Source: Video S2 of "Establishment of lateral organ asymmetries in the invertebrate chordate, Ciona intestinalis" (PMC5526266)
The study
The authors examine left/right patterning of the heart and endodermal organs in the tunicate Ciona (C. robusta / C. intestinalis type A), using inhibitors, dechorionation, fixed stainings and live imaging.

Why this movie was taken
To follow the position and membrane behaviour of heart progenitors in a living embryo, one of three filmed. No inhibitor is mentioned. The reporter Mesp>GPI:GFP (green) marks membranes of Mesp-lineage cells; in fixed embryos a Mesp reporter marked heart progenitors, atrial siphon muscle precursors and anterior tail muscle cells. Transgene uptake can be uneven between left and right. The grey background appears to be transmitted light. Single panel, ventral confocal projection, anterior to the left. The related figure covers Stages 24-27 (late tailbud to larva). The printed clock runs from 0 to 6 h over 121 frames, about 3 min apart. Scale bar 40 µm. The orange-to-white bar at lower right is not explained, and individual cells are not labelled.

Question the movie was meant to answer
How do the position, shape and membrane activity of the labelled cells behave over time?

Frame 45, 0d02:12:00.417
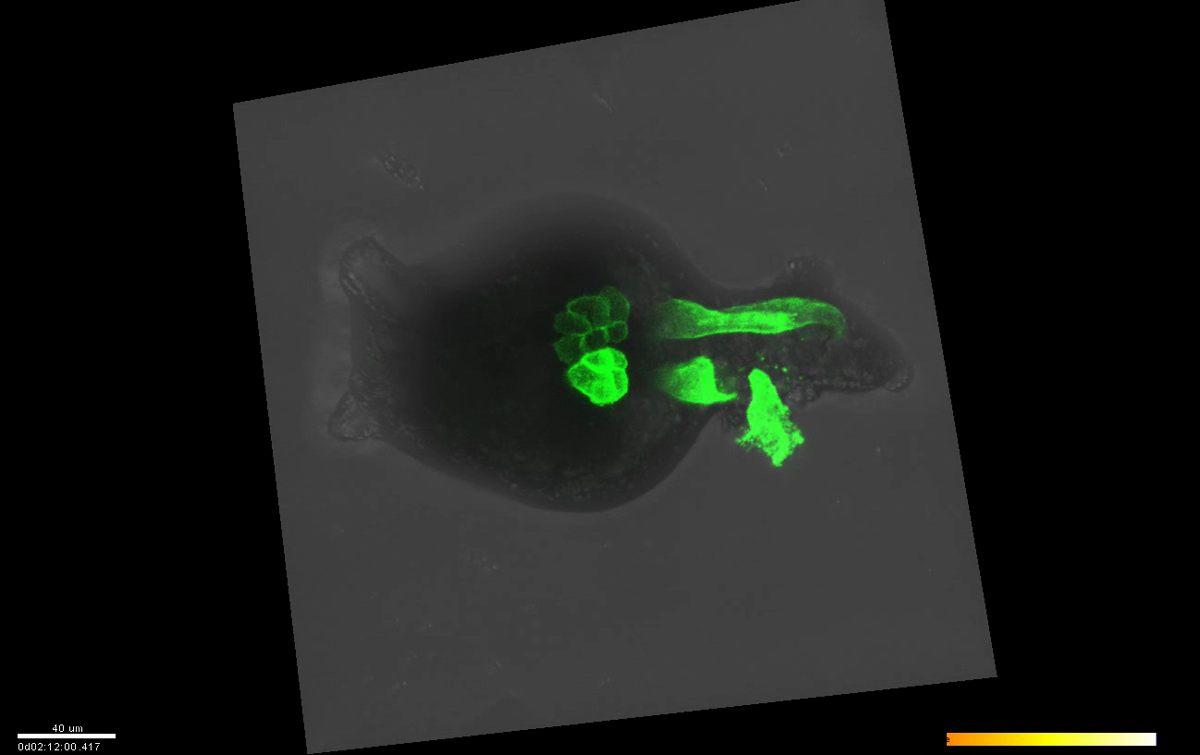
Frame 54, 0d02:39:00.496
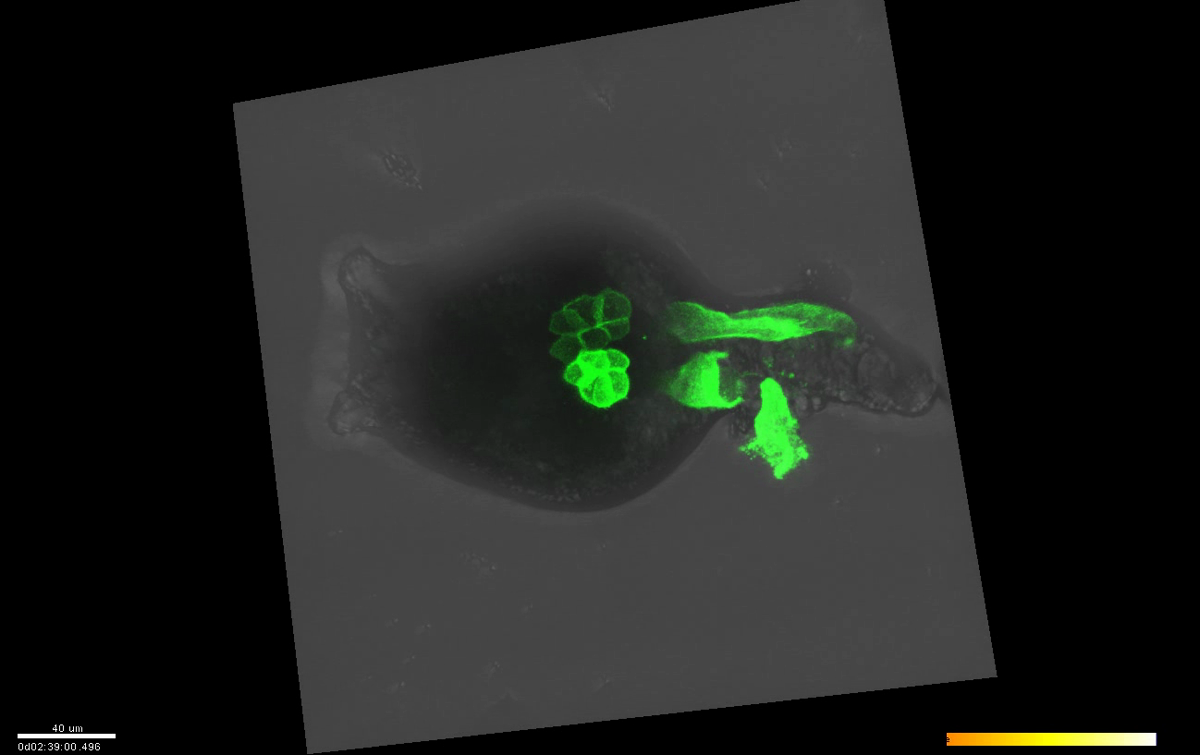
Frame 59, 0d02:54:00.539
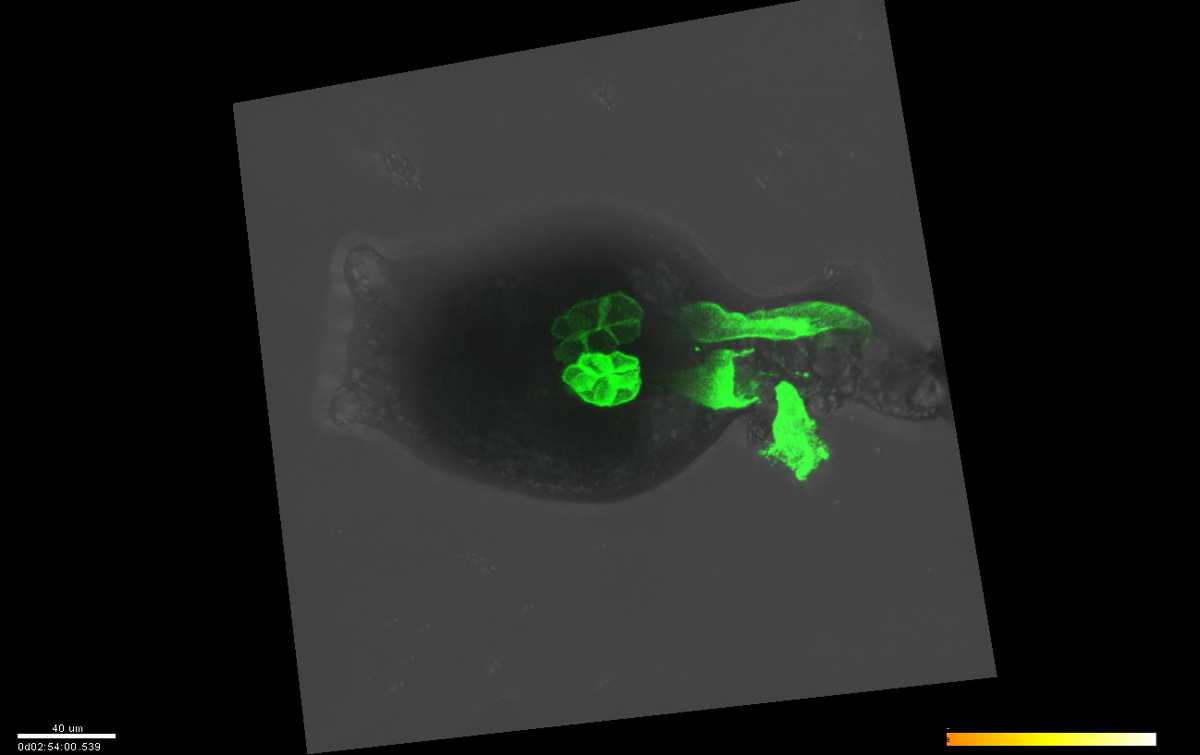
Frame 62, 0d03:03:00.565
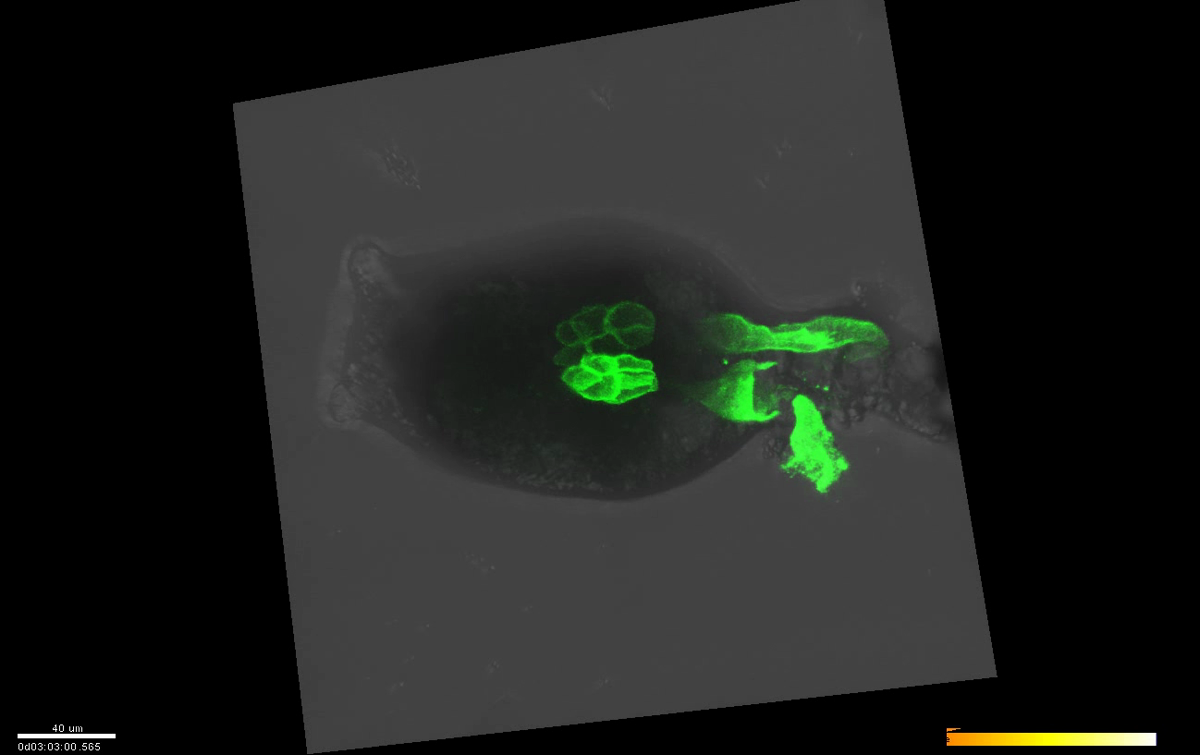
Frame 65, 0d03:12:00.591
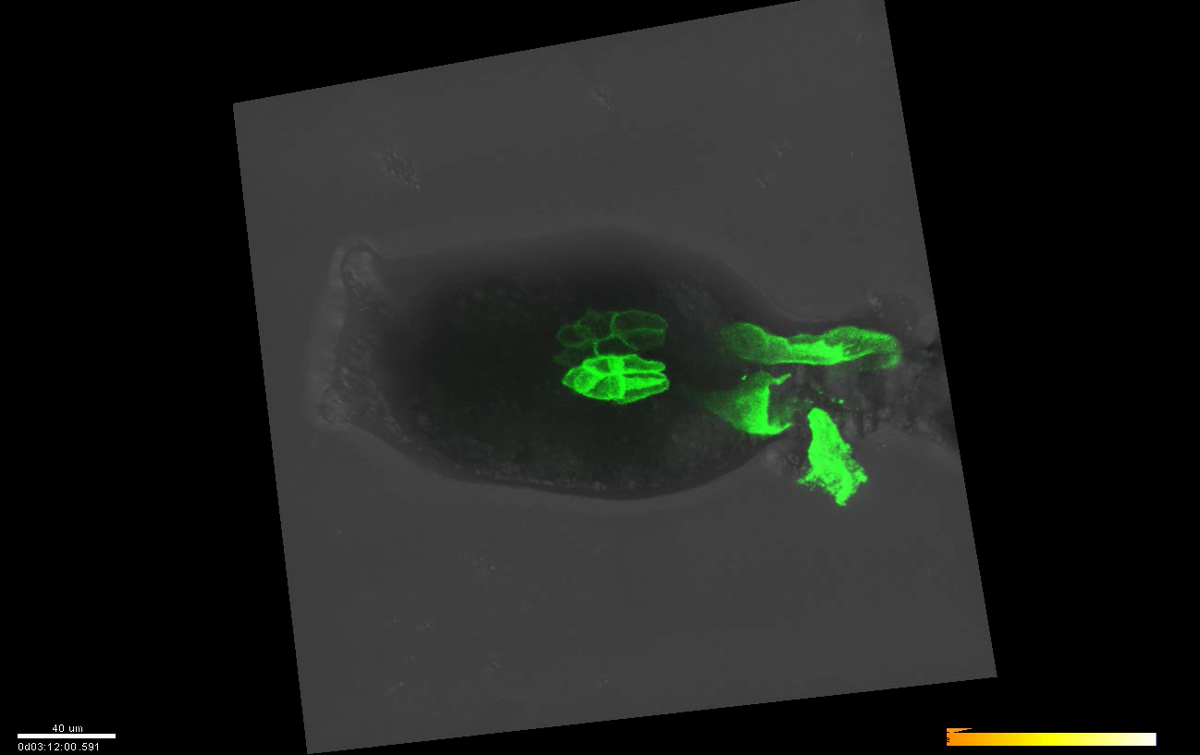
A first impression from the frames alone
Stretching starts almost together on the two sides although their division clocks differ by about 40 min. Seen in frames: the left group completes its second round near 126 min and the right near 168 min. The right group nevertheless draws out into fingers by 174-183 min, within about 15 min of its last division. The left, about an hour past its own division, stretches by 186-192 min. The younger side is therefore slightly ahead, and the trunk narrows over the same period. Inference: an embryo-wide event, such as trunk elongation or a change in neighbouring endoderm or epidermis, probably triggers the shape change rather than a timer in the lineage. The division lag acts as a natural experiment separating the two clocks.

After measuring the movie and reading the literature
Two heart halves stretch together despite staggered divisions
In two of three filmed sea-squirt embryos, the left and right heart-progenitor groups divided 18 to 39 minutes apart yet began lengthening towards the tail within about 10 minutes of each other, as the trunk changed from round to long; the third embryo had too small a lag to tell.

Neither division nor trunk shape was manipulated in any of these movies, so what triggers stretching is untested. What can be tested is whether each side stretches at a fixed delay after its own division.

Ciona heart progenitors sit as two groups beneath the trunk and make two rounds of unequal division. In this embryo the left leads. Its first round is seen at 21-33 minutes and the right's at 60-66; its second round at 117-132 and the right's at 153-171. The lag of about 35-39 minutes is plain in the membranes.

Both groups nevertheless lengthen nearly together. Length onset is 158-160 minutes on the right and 162-164 on the left; midpoints are 0-2 minutes apart. Aspect ratio gives the right an onset lead of 2 or 10 minutes depending on threshold. So the reader's 'younger side slightly ahead' cannot be excluded, but it is not robust and overlaps dividing cells on the right. Stretching begins earlier than the reader said, and the second round is not the last, since small medial cells appear to divide later.

The trunk narrows from 121 to 98 µm with onset 160 and midpoint 183, and lengthens 1.4-fold.

A second embryo repeats the test: the left leads by 18-36 minutes, yet length onsets are 158 and 160, with trunk narrowing from 154. Its stretch midpoints trail the trunk by 8-12 minutes. The third embryo is no test: its lag, right first, is only 8-12 minutes and its onsets differ by about 10, left first. Its lengthening also starts before trunk narrowing.

So 2 of 2 informative embryos, of 3 filmed, speak against a fixed delay after division. A shared cue is the natural inference. Trunk elongation is the leading candidate, but an intrinsic timer running equally on both sides would look the same. Timing matches the trunk closely in two embryos only, and most groups lengthen more (up to 2-fold) than the trunk. Tilt or flattening in projection may add apparent length.

The source paper uses these movies for lateral shift and lack of protrusion, proposing passive displacement. Its Figure 4 shows the mismatched groups without comment. The round-to-spindle trunk change is standard staging. A cell-cycle study calls progenitor divisions synchronous and, in passages read, does not link division to stretching. My searches, limited to open papers, found no report of this timing. It is a modest observation resting on two embryos.

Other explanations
1. Delay counted from each side's own division, as sole timer: about 5%. Intervals differ between sides by about 40 min (main) and 14 min (S3), while onsets differ by 2-10 and 2 min.

2. Intrinsic timer common to both sides and independent of division: about 25%. It predicts equal onsets too and these movies cannot separate it from trunk mechanics. For: S4 lengthens before trunk narrowing; strain above trunk strain. Against: close match to trunk onset in main and S3.

3. Projection effect (pitch, roll or flattening) as main cause: about 10%. For: bounding-box area rises about 1.4-1.5x in main, so some tilt or flattening contributes. Against: groups also narrow, single posterior cells become fingers, and it recurs in 3 of 3 embryos.

4. Active migration of future siphon muscle: under 10%. Coordinated blunt ends, no clear leading protrusion; the paper reports no consistent protrusion.

5. Brightness or threshold artefact: explains part of the apparent right-side lead, which changes from 10 to 2 min with threshold. It cannot create the shared 18-25 µm lengthening.

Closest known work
Nearest: PMC5526266 (opened by passages), the source: passive lateral shift attributed to endoderm in the same movies. Left as new: lengthwise stretching timed against each side's divisions and trunk shape.

PMC12705688 (opened by passages): control progenitors 'stereotyped and synchronous', dividing 13-14 hpf; leader/trailer asynchrony in S-phase; Cdc25 advances division by about 2 h. Differs: fate competence; passages read contain no stretching or left-right lag.

PMC5809146 (opened by passages): the two unequal mediolateral divisions, matching those seen here. No stretching in passages read.

PMC3849182 (opened by passages): lineage and later dorsal siphon-muscle migration. No trunk-linked stretching in passages read.

PMC7578030 (opened by passages): staging table, spherical trunk at St. 26, spindle-like at St. 27, so the trunk change is normal and known. Heart groups not mentioned there.

PMC8718802 (opened by passages): Ascidiella trunk elongated at hatching; no heart timing.

PMC8700272 and PMC6320373 (not opened; abstracts): earlier migration between epidermis and endoderm.

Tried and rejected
Threshold 0.2 merged left with right. The first right mask lost faint fingers after f63 and was replaced. The first S4 segmentation lost dim left anterior cells and gave broad ramps: left onset 86, mid 141; right onset 96, mid 131. A fixed threshold recovered most, not all, giving 94/119 and 104/127; the left onset is therefore uncertain. A trunk-width fit over a short S4 window ran across unstable early values and was not used. S3 and S4 side splits at mid-height are approximate. S3 aspect ratio (whole cluster) rose later, onset 166, midpoint 193, and cluster narrowing onset was 178 [168-182], later than trunk width. A consistent left-first order was rejected: left first in main and S3, right first in S4. No movie blocks division or trunk elongation, so there is no negative control. Division times were scored by eye once, not blind.

